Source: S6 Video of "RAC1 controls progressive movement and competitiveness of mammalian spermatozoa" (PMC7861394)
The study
The authors use computer-assisted sperm analysis (CASA), RAC1 inhibitors and genotyping of single sperm to ask what the small GTPase RAC1 does in sperm motility. They use mice carrying the t-haplotype, a variant region of chromosome 17.

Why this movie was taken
It is the heterozygous (t/+) example in a comparison of sperm from +/+, t/+ and t/t males. No inhibitor is mentioned for it. Sperm from the cauda epididymis swim in a capacitating medium at 37°C in a 100 µm deep chamber, filmed with a 4x dark-field objective. Single panel, no fluorescent marker. CASA tracks of the heads are overlaid, already complete in the first frame: blue (looks cyan), highly progressive; green, motile but less progressive; red, immotile; yellow, late tracks (recording began after the first 10 frames; excluded from analysis). The white-grey track is not explained. Methods: 90 frames at 60 Hz, 1.5 s in all. No clock or scale bar.

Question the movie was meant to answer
How do individual sperm from a t/+ male swim, in speed and in the shape of their paths?

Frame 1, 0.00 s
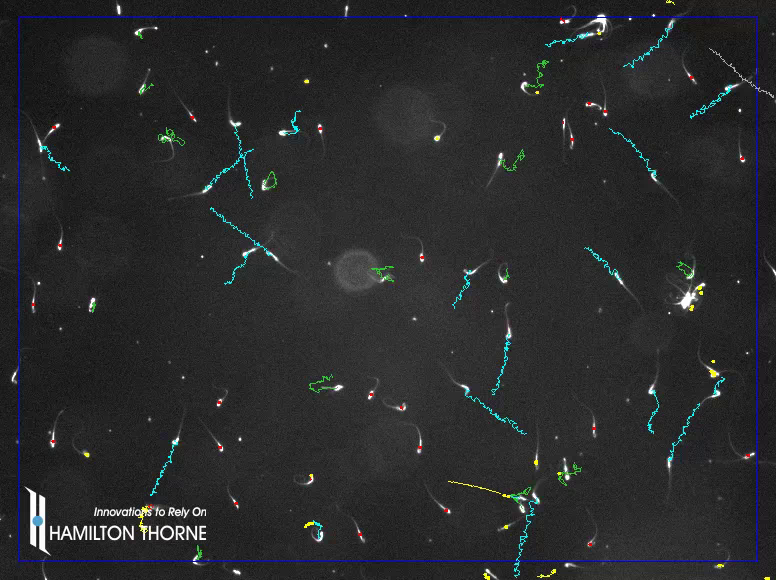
These are mouse sperm, each with a head carrying the haploid genome, a mitochondria-packed midpiece and a long flagellum. Dynein motors slide the axoneme's microtubules to bend the flagellum; in capacitating medium, bicarbonate and calcium normally raise cAMP/PKA signalling and change the beat. RAC1 is a GTPase switch whose activity probably must stay within a range for the beat to drive straight progress.

A t/+ male makes both t and + sperm. In earlier genetic work, t-encoded distorters, shared among developing spermatids, disturb Rho-type signalling in all of them, while the responder, retained by t sperm, rescues only its carriers. The test is whether this yields mixed swimming; genotype is not visible here.

The population is already strongly mixed. Highly progressive cells have long, fairly straight, finely zigzag tracks, the zigzag being the head swinging with each beat. Most of these heads sit at one end of their track with the tail trailing away from it, so the overlay shows where they are about to go. Other motile cells have short, looped or folded tracks: their flagella probably beat but give little net advance. Many others are scored immotile, including cells with extended tails, and a few sperm are clumped by their heads.

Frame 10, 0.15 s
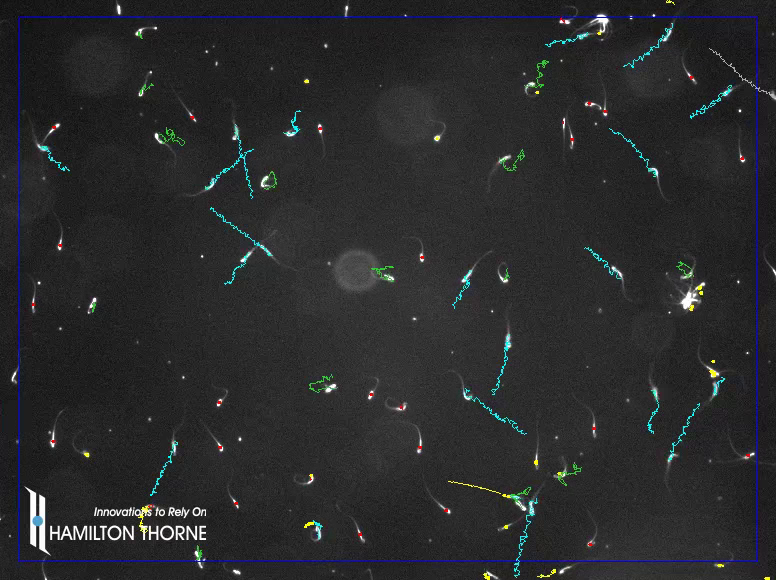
The progressive sperm turn flagellar bending into forward travel. Their heads rock from side to side while moving about a tenth of the way along tracks that had lain ahead of them, confirming the direction inferred earlier. Behind each head the tail changes from nearly straight to curved or the reverse, as expected if dyneins on opposite sides of the axoneme take turns sliding the microtubules.

Several less progressive sperm are clearly beating too, which supports the earlier guess. One hooks its flagellum sharply and partly reopens while its head gains little ground; another swings its head back and forth beside its looped track. Their motors work, so the fault is probably in the symmetry or control of the bend, although adhesion or a hyperactivated-like beat could look similar.

Most sperm scored immotile keep both head position and tail curve, so their flagella appear inactive and fluid drift is negligible. None of this assigns a genotype to any cell.

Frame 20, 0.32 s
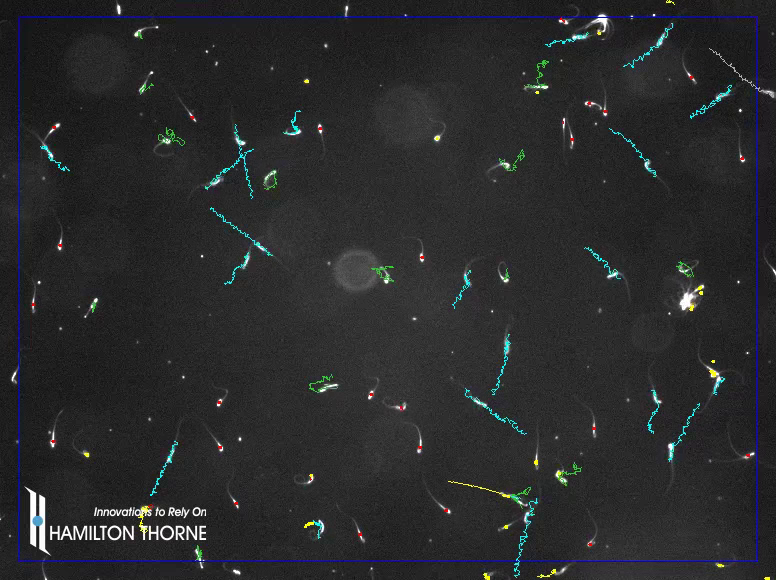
The progressive sperm keep turning alternating bends into steady travel. The heads on the long tracks swing to one side, then back, several times while moving forward; several now sit about a fifth of the way along their paths, as constant speed over 1.5 s would predict. The opposing swings therefore nearly cancel, leaving a fairly straight path. The cell swimming away from the head clump is an exception for the moment: it has held its front bent across its path since about 0.24 s and has almost stopped advancing.

The less progressive cells are not simply weak. One opens from a tight hook to almost straight, and another sweeps its tail from an open curve into a loop beneath its head, yet both heads stay within their small, tangled paths. Such deep bending argues against general dynein or ATP failure and favours poorly balanced bends, probably through altered signalling to the axoneme; misregulated RAC1 is one candidate, hyperactivation another.

Some cells scored highly progressive also have short or curved tracks, so swimming quality grades between classes. Most immotile cells still hold their shape.

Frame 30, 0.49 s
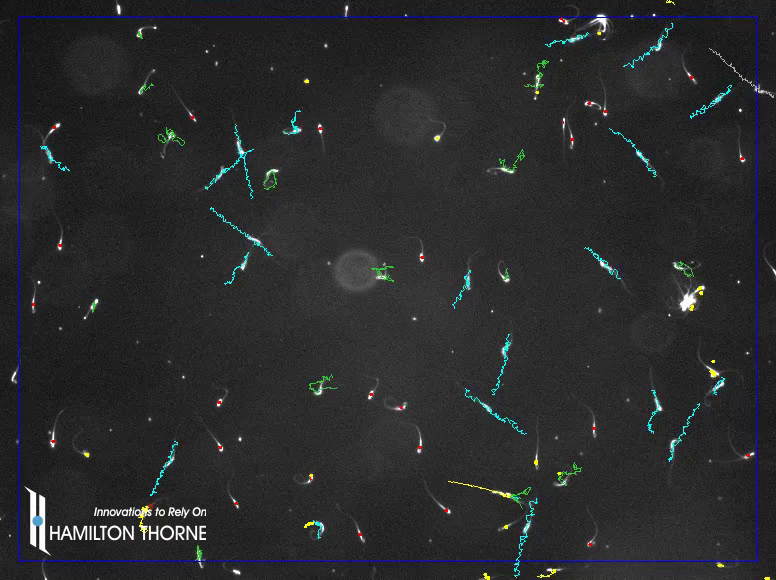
The less progressive sperm are spending their beat on turning. One near the upper edge of the field lay across its tangled track and now lies along it, about a quarter turn in 0.17 s. Another opens from a hook, points its body away from its track, then sweeps back round beside it, with hardly any net gain. Bends this large again suggest active motors, and such turning would follow if a strong bend to one side is not matched by its opposite, which fits altered axonemal signalling, though transient adhesion could also pivot a cell.

The progressive sperm instead recover their heading after each swing. The cell by the head clump kept its front across its path until about 0.37 s, roughly 0.13 s in all, then swung back into line in under a tenth of a second and advanced; a lingering bend therefore does not by itself make a poor steerer. Several long-tracked cells are now about a third of the way along their tracks, so their pace is holding. The cell on the unexplained track also swims forward, inward from the edge.

Most immotile cells keep their place and shape. The behaviours coexist in the same medium, so cell-intrinsic differences are likely, but genotype remains unseen.

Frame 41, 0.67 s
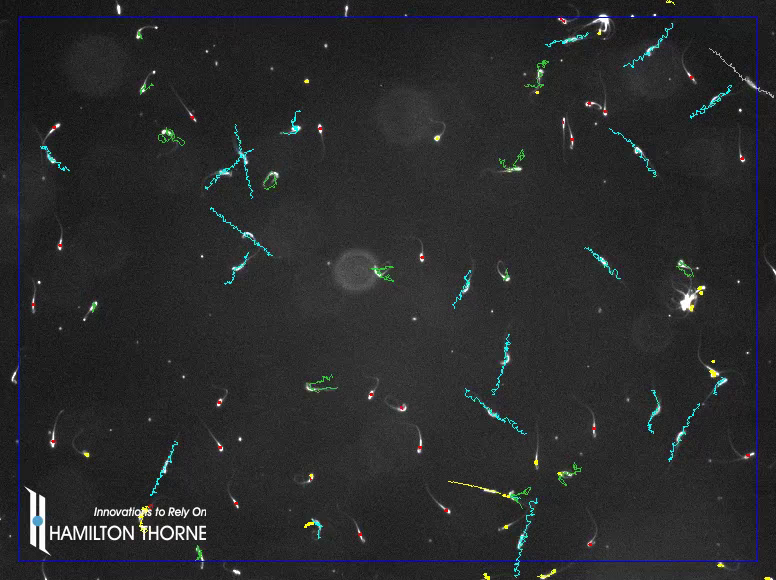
The progressive sperm keep their heading as their bends alternate, and several are now a little under halfway along their tracks, so pace is still steady at 0.67 s. Straightness is a separate property: one highly progressive cell near the head clump follows a kinked path, its body curving through the bend as it swims on.

The less progressive cells fail more in heading than in force. One near the middle of the lower field swings its body into line and carries its head to the far end of its small looped track, a shift comparable to that of the progressive cells, but the track folds back there. Another closes into a hook, partly changes shape and hooks again on the same side, consistent with a repeated one-sided bend. This strengthens the case for unbalanced beat control, perhaps through misregulated RAC1; hyperactivation remains possible. Most immotile cells are unchanged.

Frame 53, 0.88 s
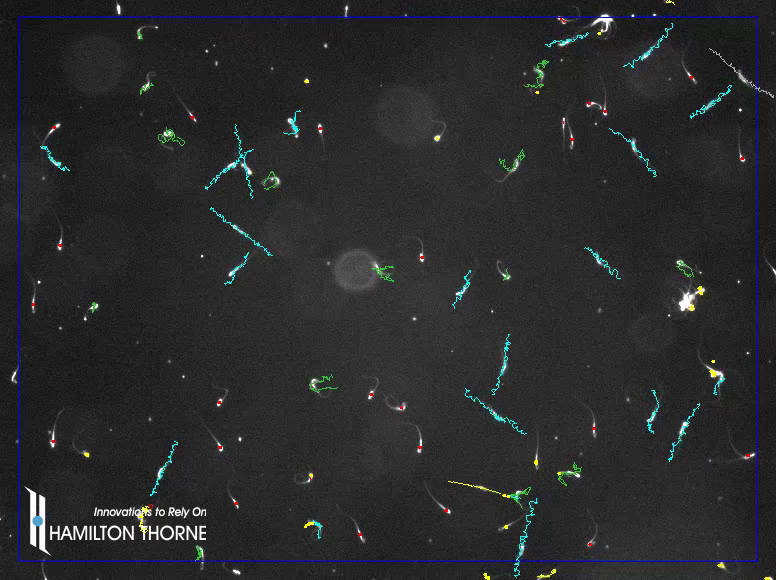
The sperm that had crossed its small folded track in the lower field now shows why its effort brings little progress: it turns around at the fold. Its body lies along the track, tips obliquely, then curls into an upright hook, while its head stays near the turning point. Because this cell travelled freely moments ago, permanent adhesion is unlikely; a strong bend to one side that is not balanced by its opposite would explain the turn, as could a hyperactivated-like beat. Another less progressive cell in the upper field swings from lying across its track to standing steeply with its tail curved behind it.

A short-tracked cell scored highly progressive also swings its body by nearly a right angle with little net gain, so the class again contains poor steerers. A second one has swum up to two stationary sperm joined at their heads and, from about 0.79 s, bends sharply across them; whether contact or its own bend turns it cannot be told. By contrast, the long-tracked sperm pass the halfway point, alternating bends without losing their heading or obviously slowing. Most immotile cells are unchanged. Steering thus separates these motile cells more clearly than the ability to bend, compatible with differing RAC1 control but not proof of it.

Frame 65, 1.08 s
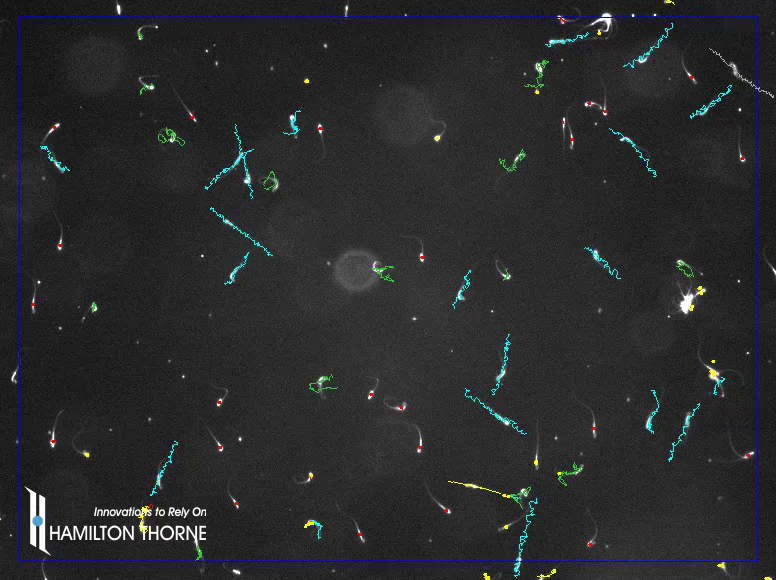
The less progressive sperm still bend strongly but poorly balance the bend. The cell beside the round, out-of-focus object straightens almost fully within about 0.03 s, curls into a hook over the next 0.07 s, and then stays hooked for roughly 0.1 s, its head gaining almost nothing. Because it opens and closes so quickly, its dyneins must be active and supplied with ATP. The lingering hook could mean that switching to the opposite bend is delayed or weak, but a progressive cell earlier held a bend for as long and still recovered its heading; a hyperactivated-like beat would look similar. In the upper field, another cell swings from steep to lying across its small track, again turning rather than travelling. The cell that turned at its fold now moves off along the other arm of its track.

The long-tracked sperm alternate their bends and have reached about 70% of their paths, as constant speed predicts. Two whose tracks cross keep separate courses, but the second reaches the crossing about 0.35 s after the first head has passed, so they hardly test each other. The cell that met the stationary pair has left its old heading and lies along them, so close neighbours can matter. Most immotile cells are unchanged. Misregulated RAC1 remains a candidate for the poor steering, but genotype is still unseen.

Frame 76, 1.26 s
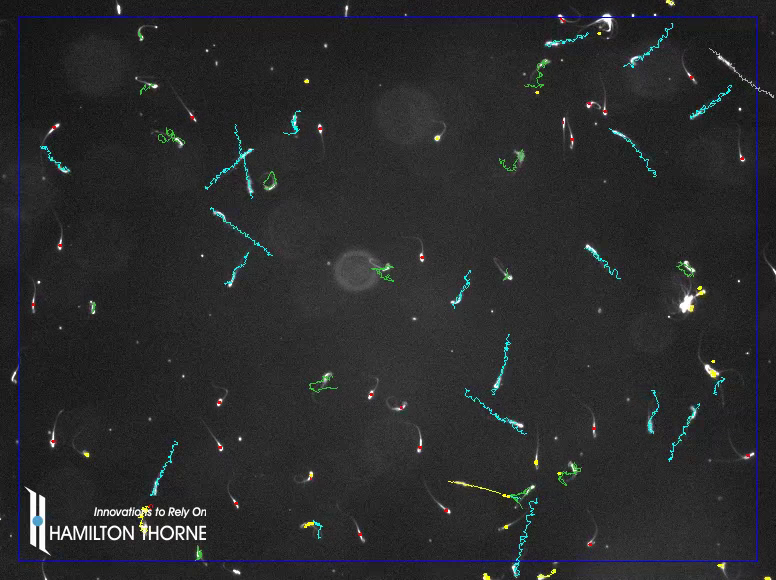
The progressive sperm can also bend deeply, but they usually follow each bend quickly with a correcting one. Two long-tracked cells in the lower field throw the front of the body well across their paths at about 1.15 s, yet are roughly back in line within 0.05 s or so and keep advancing. Many long-tracked cells are now about 80 to 85% along, so average pace has held. A large bend alone therefore does not cost a sperm its heading.

The less progressive cells lack this balance. The one on the folded track hooks to one side, opens nearly straight and hooks to the same side again, several times, while its head moves on along the return arm. The one beside the late-tracked swimmer closes into a hook by 1.15 s, then opens obliquely and stays nearly straight to 1.26 s, with no clear opposite bend; its nearest less progressive neighbour bends ever deeper and curls over its own looped track. The cell beside the round object has turned about, its head now pointing back from the hook. Active dyneins with poorly timed or one-sided switching would explain all four, and misregulated RAC1 or a hyperactivated-like beat remains possible. Most immotile cells are unchanged, and no genotype can be assigned.

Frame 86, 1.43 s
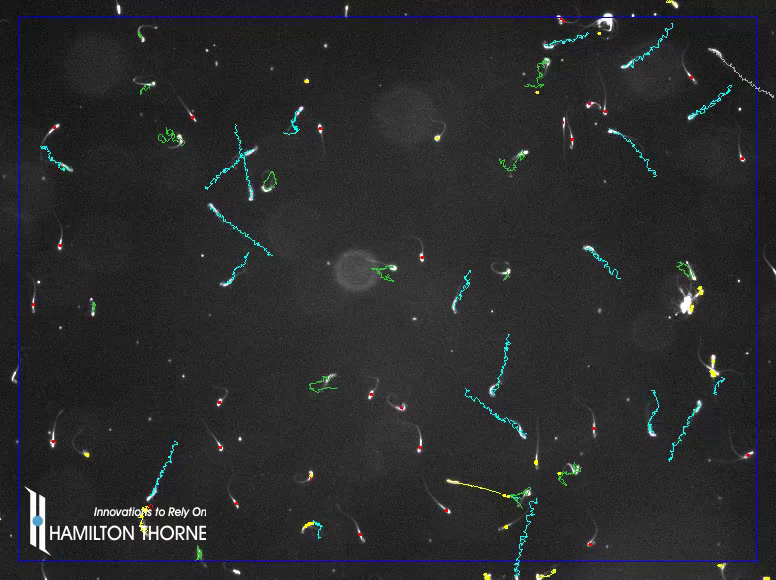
The progressive sperm finish much as they began, balancing each bend with the next: many heads are now at or close to the far ends of their tracks, so average pace and heading held for about 1.4 s. The longest paths are about one and a half to nearly two visible body lengths. A few tilt sharply across the path at the very end, as in the ordinary beat. The cell that met the stationary pair has passed to their far side and turned again.

The less progressive cells still work hard for little travel. One right of the round object, which had barely changed its tail curve for over a second, swings its front into a hook in about 0.1 s. The cell beside the late-tracked swimmer hooks again after its straight phase, whereas the one beside the round object straightens, so hooking is reversible and not a fixed deformity. In the upper field, a cell on a small closed loop has by now gone most of the way round it in one direction, its body curved inward, which is what a persistent one-sided bend would give. This favours faulty timing or symmetry of dynein switching over lost motor power in these cells.

Most immotile cells are unchanged. The mixed swimming fits t and + sperm responding differently to shared distorters, probably through RAC1, but single-sperm genotyping must test it; hyperactivation is not excluded.

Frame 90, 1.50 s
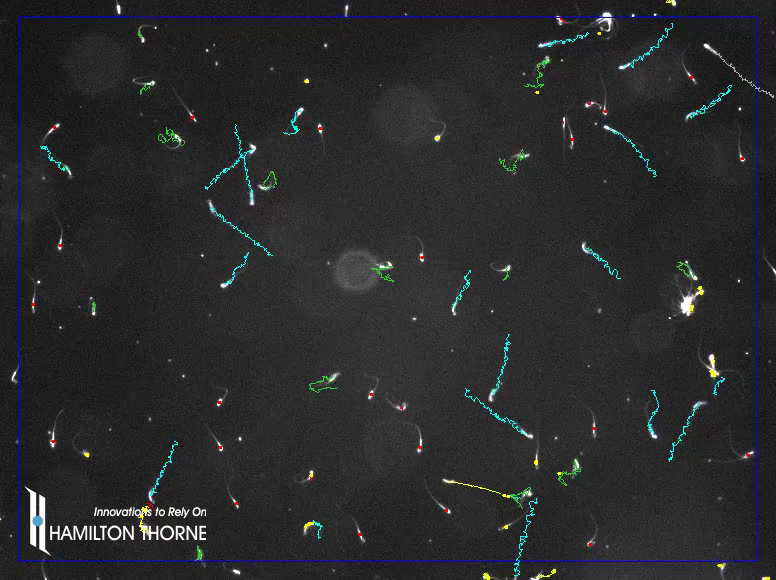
The sperm keep their contrasting styles to the last frame. Long-tracked sperm still pair each bend with forward gain: one near the head clump straightens by 1.45 s, stays so to 1.48 s and then curves sharply at the front, while another, lower down, swings its front across its path. These are late phases of the beat, and the movie ends before any correcting bend. One late-tracked cell, excluded from analysis, also keeps advancing along a long path with hardly any zigzag, so some straight swimmers go uncounted.

In the lower field, the less progressive cell that had curled over its looped track opens from its hook to an upright, nearly straight body within about 0.03 s and stays so, with its head barely displaced. Its dyneins can therefore release a bend as well as make one, which again points to faulty bend control, with misregulated RAC1 one possible cause. The cell on the folded track ends near the tip of its return arm: it has kept travelling since its turn, so its early reversal, more than lack of pace, explains its small net gain. Most immotile cells are unchanged.

Mixed swimming alone does not prove a t-versus-+ difference, since wild-type samples can vary too; the +/+ and t/t comparison and single-sperm genotyping must decide.

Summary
Sperm swim when axonemal dyneins take turns bending the flagellum to opposite sides, and the path depends on how well those bends balance. About 20 tracked cells are highly progressive. In most of these, heads swing from side to side but keep their heading, lying about a fifth of the way along at 0.32 s, just past half at 0.88 s, 80 to 85% at 1.26 s and near or beyond the end at 1.50 s. One instead bends sharply on reaching two stationary sperm, passes along them and leaves on a new heading.

About 14 cells are less progressive. Most bend strongly but turn. One in the lower field travels along one arm of its folded track, turns at the fold by 0.88 s and returns along the other arm by 1.50 s; one in the upper field goes most of the way round a small loop in one direction, its body curved inward. Others hook, open and hook again with little gain. Their dyneins work, so bend timing or symmetry is the likelier fault, perhaps through misregulated RAC1; a hyperactivated-like beat or brief adhesion could look similar. A few others creep with a nearly fixed tail curve for much of the movie, and for these weak motor activity is not excluded. About 27 cells are scored immotile; most keep their position and tail shape throughout, though at least one twitches in place.

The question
Sperm from this t/+ male swim in graded ways. Many hold steady, nearly straight courses, the best covering about one and a half to nearly two visible body lengths in 1.5 s; others loop or turn back, and many do not move. Comparing 0.00, 0.32, 0.88, 1.26 and 1.50 s shows this directly.

The movie answers the question partly. Path shapes and relative speeds are clear, but absolute speed is not, because there is no scale bar. In the companion movies, the +/+ sample has mostly long straight tracks and only about four less progressive cells, and the t/t sample has no highly progressive track, so t/+ lies between them. One movie per genotype is an illustration, not a statistic. The pattern fits t sperm being rescued from distorter effects on Rho signalling while + sperm are not (PMC6394906), but genotype is invisible and RAC1 is not manipulated here. Another study found that even the fastest quarter of t/+ sperm swam more slowly and less straight than that of +/+, with no evidence of two subpopulations (PMC9508062), so good and poor swimmers here should not be read as t and +. Inhibitors and single-sperm genotyping are needed.

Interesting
1. Some less progressive cells seem to bend repeatedly to the same side: the folded-track cell hooks and reopens several times, and another circles one way. One holds its hook for about 0.1 s, but a highly progressive cell held a bend for about 0.13 s (0.24 to 0.37 s) and recovered its heading, so asymmetry may matter more than delay. Confidence is moderate, because head orientation and rolling are unresolved, and premature hyperactivation has been reported in t/+ sperm (reviewed in PMC9508062). High-speed imaging of flagellar curvature, with calcium imaging and RAC1 inhibition, could separate the two.

2. Many cells scored immotile keep curved tails unchanged for 1.5 s. Their axonemes may be arrested in a bend, or the tails may be structurally bent or the cells dead. The fixed shapes are clear; the cause is unknown. Viability staining, then demembranation and reactivation with ATP, would distinguish these.

3. One late-tracked cell advances along a nearly smooth path, visible from about 0.3 to 1.50 s, without the usual zigzag, although its body undulates slightly. It may beat with less head swing or roll differently. Confidence is low: it is one cell, and tracking could smooth the path. Retracking the raw frames and three-dimensional imaging at higher magnification would test this.

